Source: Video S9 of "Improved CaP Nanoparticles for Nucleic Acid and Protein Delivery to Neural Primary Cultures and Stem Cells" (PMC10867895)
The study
The authors develop a two-step way of making calcium phosphate nanoparticles ("teleofection") to carry DNA, RNA and proteins into primary neurons and neural stem cells, and test its use in imaging and molecular assays.

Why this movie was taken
It belongs to a set of live recordings of individual spines and axonal structures outlined by a transfected reporter. The listed subject is an axon with terminaux boutons in a primary cortical neuron (rat or mouse; not stated for this movie). GFP fills the transfected cell and shows its shape; it is not an activity sensor. Single panel, shown here in greyscale. The methods give confocal Z-stacks (63x oil objective) at 25 or 65 days in vitro, one image every 2 min for 10 h, 0.066 µm per pixel at acquisition; the file has 146 frames, so its exact time span and scale are unsure. No clock or scale bar is visible in the frames supplied.

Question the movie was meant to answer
How do the shape and position of the labelled axonal structure behave over time?

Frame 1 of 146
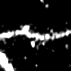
A cortical neuron filled with GFP shows its axon crossing the field, with side structures that fit terminaux boutons: small presynaptic swellings held off the shaft on short, thin stalks. In other work, such boutons hold synaptic vesicles, mitochondria and an active zone facing a postsynaptic partner. Actin supports their stalks and heads, while microtubules run mainly in the shaft and carry cargo along it. Because actin turns over within minutes, these side structures can extend, shrink or swing while the shaft stays put. The recording asks how stable they are; GFP reports cytoplasmic shape, not release or synaptic contact.

At the start, the axon is already irregular and studded with varicosities, more beaded toward one end. An oval head hangs from a narrow neck mid-shaft, beside a thin, dim filopodium-like process and a smaller head on a faint stalk. A broad, stubby outgrowth leaves the opposite side. The narrow gaps in the shaft are probably thin segments lost to the harsh contrast, not breaks. A much thicker neurite nearby may be a dendrite. Stalked boutons and dendritic spines look alike in a cytoplasmic fill, so the axonal identity rests on the authors' label. One frame cannot show which protrusions are stable.

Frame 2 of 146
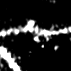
The axon and its side structures keep their basic arrangement while fine outlines change. The shaft, broad outgrowth, stalked heads and neighbouring thick neurite all shift together by a similar amount, so this is mostly drift of the field and not bouton migration. Once that is allowed for, the oval head stays on its narrow neck but becomes wedge-shaped, with a small toe pointing toward the smaller head, which now joins the shaft by a more visible stalk. Actin turnover in heads and stalks could do this, but features this small sit close to the detection limit, and head rotation or a focus change would look similar, so one change of outline is not yet evidence of remodelling.

The filopodium-like process has nearly vanished, leaving a faint trace and a compact spot beyond it. It may have retracted or thinned below detection; the spot could be its tip or unrelated.

The beading noted earlier toward one end is not a fixed feature: that stretch now looks continuous while the opposite stretch looks beaded. Such shifting gaps support thin or out-of-focus segments, not breaks.

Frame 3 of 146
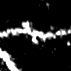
The axon keeps both of its side heads while their links to the shaft look different again. The wedge-shaped head keeps its toe, but its thin, faint neck is now a broad bridge continuous with the shaft. The smaller head has lost its rounded end and become a tapered spike, perhaps because cytoplasm drew back toward the shaft or the head turned edge-on. On the opposite side, the broad outgrowth now has two lobes, and a dim, slender process stands beside it. Actin can remodel such links within minutes, but a structure lasting a single frame cannot be told from a change in focus or contrast.

The adjacent gap in the shaft filled as the neck broadened, which fits a focus change for both. Gaps again shifted along the shaft, further evidence that they are not fixed boutons or breaks. The whole field drifted again. The outgrowth followed the shaft closely, while the stalked head lagged slightly and its centre lay nearer the shaft, mainly because the bridge joined it; this is too small to show bending of the axon. The isolated spot dimmed without following this drift, making it less likely to be the lost filopodium's tip.

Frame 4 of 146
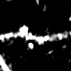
The stalked bouton probably stays tethered to the axon by a neck now too thin, or too far out of focus, to detect. Its head has lost the toe and rounded into an isolated oval, with a dark gap where the broad bridge was, yet it shifted by about as much as the nearby shaft, as an attached bouton should. Actin could have narrowed the neck, but pinching off is not shown. Since this link went from faint to broad to invisible over three frames, the broadening in frame 3 was not lasting remodelling and may largely reflect focus and harsh contrast.

The outgrowth on the opposite side keeps its place on the axon, while its two lobes merge into one peaked mass, by cytoplasm filling the cleft or by rotation. The slender process beside it is no longer distinct; the knob there may be its remnant or the shaft's shoulder. The smaller head's spike is now a blunt stub, consistent with retraction or a changed viewing angle.

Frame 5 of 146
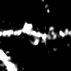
The stalked bouton is still part of the axon: a dim neck again links its head to the shaft, which supports a persistent tether over pinching off in frame 4. The head also carries a thin, curved process from its outer end, arching back toward the axon. After allowing for drift, its base lies near the faint speck beside the head in frame 4, so a filopodium-like extension may have grown from there. Actin polymerisation could do this within minutes, but a process rotating into focus would look the same.

The smaller head has gone from a blunt stub to a narrow spike with a dim side toe. Having been spike, stub and spike again, it shows no net growth or retraction yet. The outgrowth opposite stays broad and attached, its peak now a flatter top with one sharp corner.

Farther along, the shaft breaks into dim pieces around a dark centre, probably thin or out-of-focus axon and not fragmentation.

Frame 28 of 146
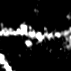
The axon keeps its main side structures over this longer interval, so their sites on the shaft are more stable than their outlines. The broad outgrowth and the smaller head remain about the same distance apart, while the stalked bouton now sits nearer the outgrowth and somewhat farther off the shaft. That offset exceeds shared drift and recurs despite frame-to-frame wobble, so the bouton probably swung on a lengthened or more flexible neck, perhaps through actin remodelling. Its head is a separate oval here, but a faint link appeared shortly before, again favouring a thin tether over pinching off.

The head's curved process is gone, so it was short-lived or only briefly in focus. The smaller head is now a broad wedge with a dim side process, still showing no steady growth or retraction. The shaft beyond it, earlier broken around a dark centre, is again a nearly continuous beaded line, which argues against axonal fragmentation.

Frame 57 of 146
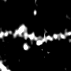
The axon still holds all three main side structures, and the stalked bouton has been the most mobile of them. From about frame 34 to 53 its head stood almost directly opposite the broad outgrowth, only about 0.1 µm from it along the axon (if the file keeps the acquisition scale) against about 0.3 µm around frame 28, and also farther off the shaft. From frame 54 it swung back, so by now it lies near its frame 28 position. A head pivoting on a flexible neck, perhaps driven by actin, fits an excursion that reverses.

Its neck is unresolved, but a dim stub on the nearby shaft and a faint link at frame 47 still favour a tether, and a longer, thinner neck would be harder to detect while the head stood farther out. The head looked broken into pieces at frame 56 and is now a compact oval, so it was not disassembling.

The outgrowth is peaked, with a dark gap beneath, and was rounder shortly before. Its base changes width from frame to frame without trend, so this is not a lasting narrowing.

Across from the smaller head, a thin, filopodium-like process rises from the shaft where only a spot showed at frame 28. It keeps flickering at this site, suggesting a recurrent protrusion site or a fine process at the detection limit. The smaller head alternates between point and bulge with no clear net growth.

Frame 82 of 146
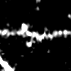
The axon holds its three main side structures in place over this interval, and the stalked bouton's position has been steady. Since about frame 58 its head has kept nearly the same offset from the broad outgrowth, about 0.3 µm along the axon if the file keeps the acquisition scale, and much the same distance from the shaft, with less wandering than before. A thin neck now links its cupped head to the shaft, and fainter pieces of neck showed at nearly the same place at frames 73, 76 and 80, which is good evidence for a persistent tether. A small knob beside the neck may be a brief protrusion or noise.

The outgrowth joins the shaft on a broad base, with no overall change in its width. The smaller head is a blunt, toothed bulge, still without net growth. Across from it, the fine process keeps reappearing, now as a hazy knob, which favours a persistent protrusion site. Probably stable attachments, perhaps adhesion to partners that GFP cannot show, hold the positions, while actin turnover and limited detection both contribute to the changing outlines.

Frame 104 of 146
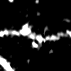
The axon has kept its three main side structures, but the stalked bouton now sits closer to the smaller head. Its head held its offset from the outgrowth until about frame 97, then moved along the axon over the last few frames, going back near its earlier alignment at frames 100 and 103 and out again. By now it lies roughly 0.3 µm farther from the outgrowth than before, if the file keeps the acquisition scale. A head pivoting on a flexible neck fits this to-and-fro, though it is too soon to say whether the new position will hold. A very short, faint link joins it to the shaft now, although the neck was undetectable just before.

The smaller head carries a dim extension alongside the bouton, and at frame 101 a faint loop appeared to join the two. Actin-driven filopodia could do this, and a filopodial contact might even draw the head across, but overlap in projection would look the same, so contact is unproven.

The fine process across from the smaller head holds its site as a slender, curved strand, strengthening the case for one persistent protrusion. The outgrowth remains broad-based, and a thin process repeatedly reappears beside it. The axon thus preserves attachment sites while the bouton's head changes place, without clear net growth.

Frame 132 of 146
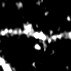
The axon has remodelled its smaller head, the clearest shape change so far. Until about frame 122 a broad wedge stood close to the shaft there; from about frame 126 the wedge has shrunk and a slender process reaches outward instead, several times ending in a small knob level with the bouton. Actin-driven extension, with cytoplasm redistributed into the process, could produce this, so growth is now likely at this site. Tilt remains possible, and contact with the bouton is unproven.

The stalked bouton has kept the place it moved to near frame 104, closer to the smaller head, so that shift was lasting. It now stands only slightly farther off the shaft, less than it did around frames 43–53, so its neck need not have grown. The neck showed often up to frame 123 but only as faint fragments since; the head's steady position still favours a tether.

The axon as a whole has turned by about 6° in the image plane since frame 97 or so, and from about frame 126 the thick neighbouring neurite lies farther from the outgrowth by about 0.3 µm, if the file keeps the acquisition scale. Slack or pulling in the culture could cause either.

The process across from the smaller head persists as a short knob. The outgrowth keeps its site, its base varying from frame to frame. The shaft's thick segment beside it is too brief to count as swelling.

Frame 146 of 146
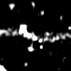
The axon ends the recording with its stalked bouton clearly tethered: a thin neck, wider at the head and very fine at the shaft, spans the gap that looked empty at frame 132. The resolved neck argues against pinching off. The head drew slightly nearer the shaft around frames 133–140 and stands farther out again in the last few, so its distance fluctuates and no steady outward growth is shown. Its offset along the axon has hardly changed since frame 132.

The smaller head now sits level with the bouton as a compact knob beyond a dark gap, so the outward extension at this site has lasted. It recently alternated between a jagged head, a faint speck and an attached slender process, so it is probably a small head on a stalk near the detection limit. At frame 145 a faint arc led from that process toward the bouton, and a short barb remains on the bouton, but contact is still unproven.

The outgrowth and the process opposite the smaller head keep their sites. The thick neurite has almost left the view, but the axon and its outgrowth have shifted the same way, so over these last frames this is drift of the field and not retraction. Overall, attachment points persist while heads and fine processes move, probably through actin turnover; GFP cannot show whether synaptic function changed.

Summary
A GFP-filled cortical axon keeps its side structures at nearly fixed sites while the stalked bouton's head moves about and one smaller head extends. In dendritic spines, actin turns over in pools of under a minute and about 17 min (PMC4122166), while microtubules stabilise the shaft in other work. That probably explains the contrast here, although GFP shows neither. The bouton's head lay toward the smaller head at first, moved toward the broad outgrowth by frame 28, stood almost opposite it around frames 43–53, swung back by frame 57 and stayed there to about frame 97. It then moved toward the smaller head and kept that place to the end. Its neck is seen repeatedly, most clearly at frames 82 and 146, supporting a persistent tether. The smaller head was a wedge close to the shaft until about frame 122, then a slender process or outer knob from about frame 126. The outgrowth stayed anchored without lasting change. No side structure was clearly lost, and no gap in the shaft lasted. At one frame per 2 min the file covers about 4.8 h, but that interval is unconfirmed.

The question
The movie answers this partly. Position is the clearer result: the outgrowth, stalked bouton and smaller head keep their order and approximate attachment sites from frame 1 to 146. The bouton's head is more mobile than its base. It ranges over about 0.1–0.6 µm along the axon relative to the outgrowth, if the file keeps the acquisition scale, and its last shift, near frame 100, is lasting. Its distance from the shaft fluctuates without steady growth after the first frames. Shape is less certain. Fine outlines of the bouton and the beading of the shaft are not carried from one frame to the next, so a toe, lobe or missing neck in a single frame cannot be called remodelling. The smaller head's extension persists for about 20 frames and is the best-supported shape change. Neither true neck length, growth rates nor synaptic function can be measured here.

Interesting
First, the thick neighbouring neurite nearly leaves the view in the last six frames. Most of that is drift: the axon's outgrowth shifts the same way and their separation does not change then. A smaller real separation, about 0.3 µm, appeared earlier, around frames 126–133, after the axon had turned by about 6°. I am moderately sure of it; bending, tension in the culture or focus could cause it. Full Z-stacks, a longer recording and a dendritic marker would test it.

Second, the bouton moves toward the smaller head near frame 100, and the smaller head extends about 25 frames later to the same level. Faint arcs between them appear at frames 101 and 145. They might touch each other, follow a common unlabelled partner, or move independently. Confidence is low. A second-colour fill of neighbours, with synaptophysin and PSD-95 labels, would test this and check that these are boutons and not dendritic spines. One in vivo study counts a terminaux bouton only when it protrudes at least 1 µm (PMC12119023); the head's centre here lies about 0.5–0.8 µm from the middle of the shaft, so the identity is not settled by size.

Third, a fine process recurs opposite the smaller head throughout the movie, more often than signal at other points along the plain shaft, perhaps marking a local actin nucleation site. Confidence is high for recurrence, low for mechanism. Imaging LifeAct with GFP, then inhibiting Arp2/3 or formins, would test it.

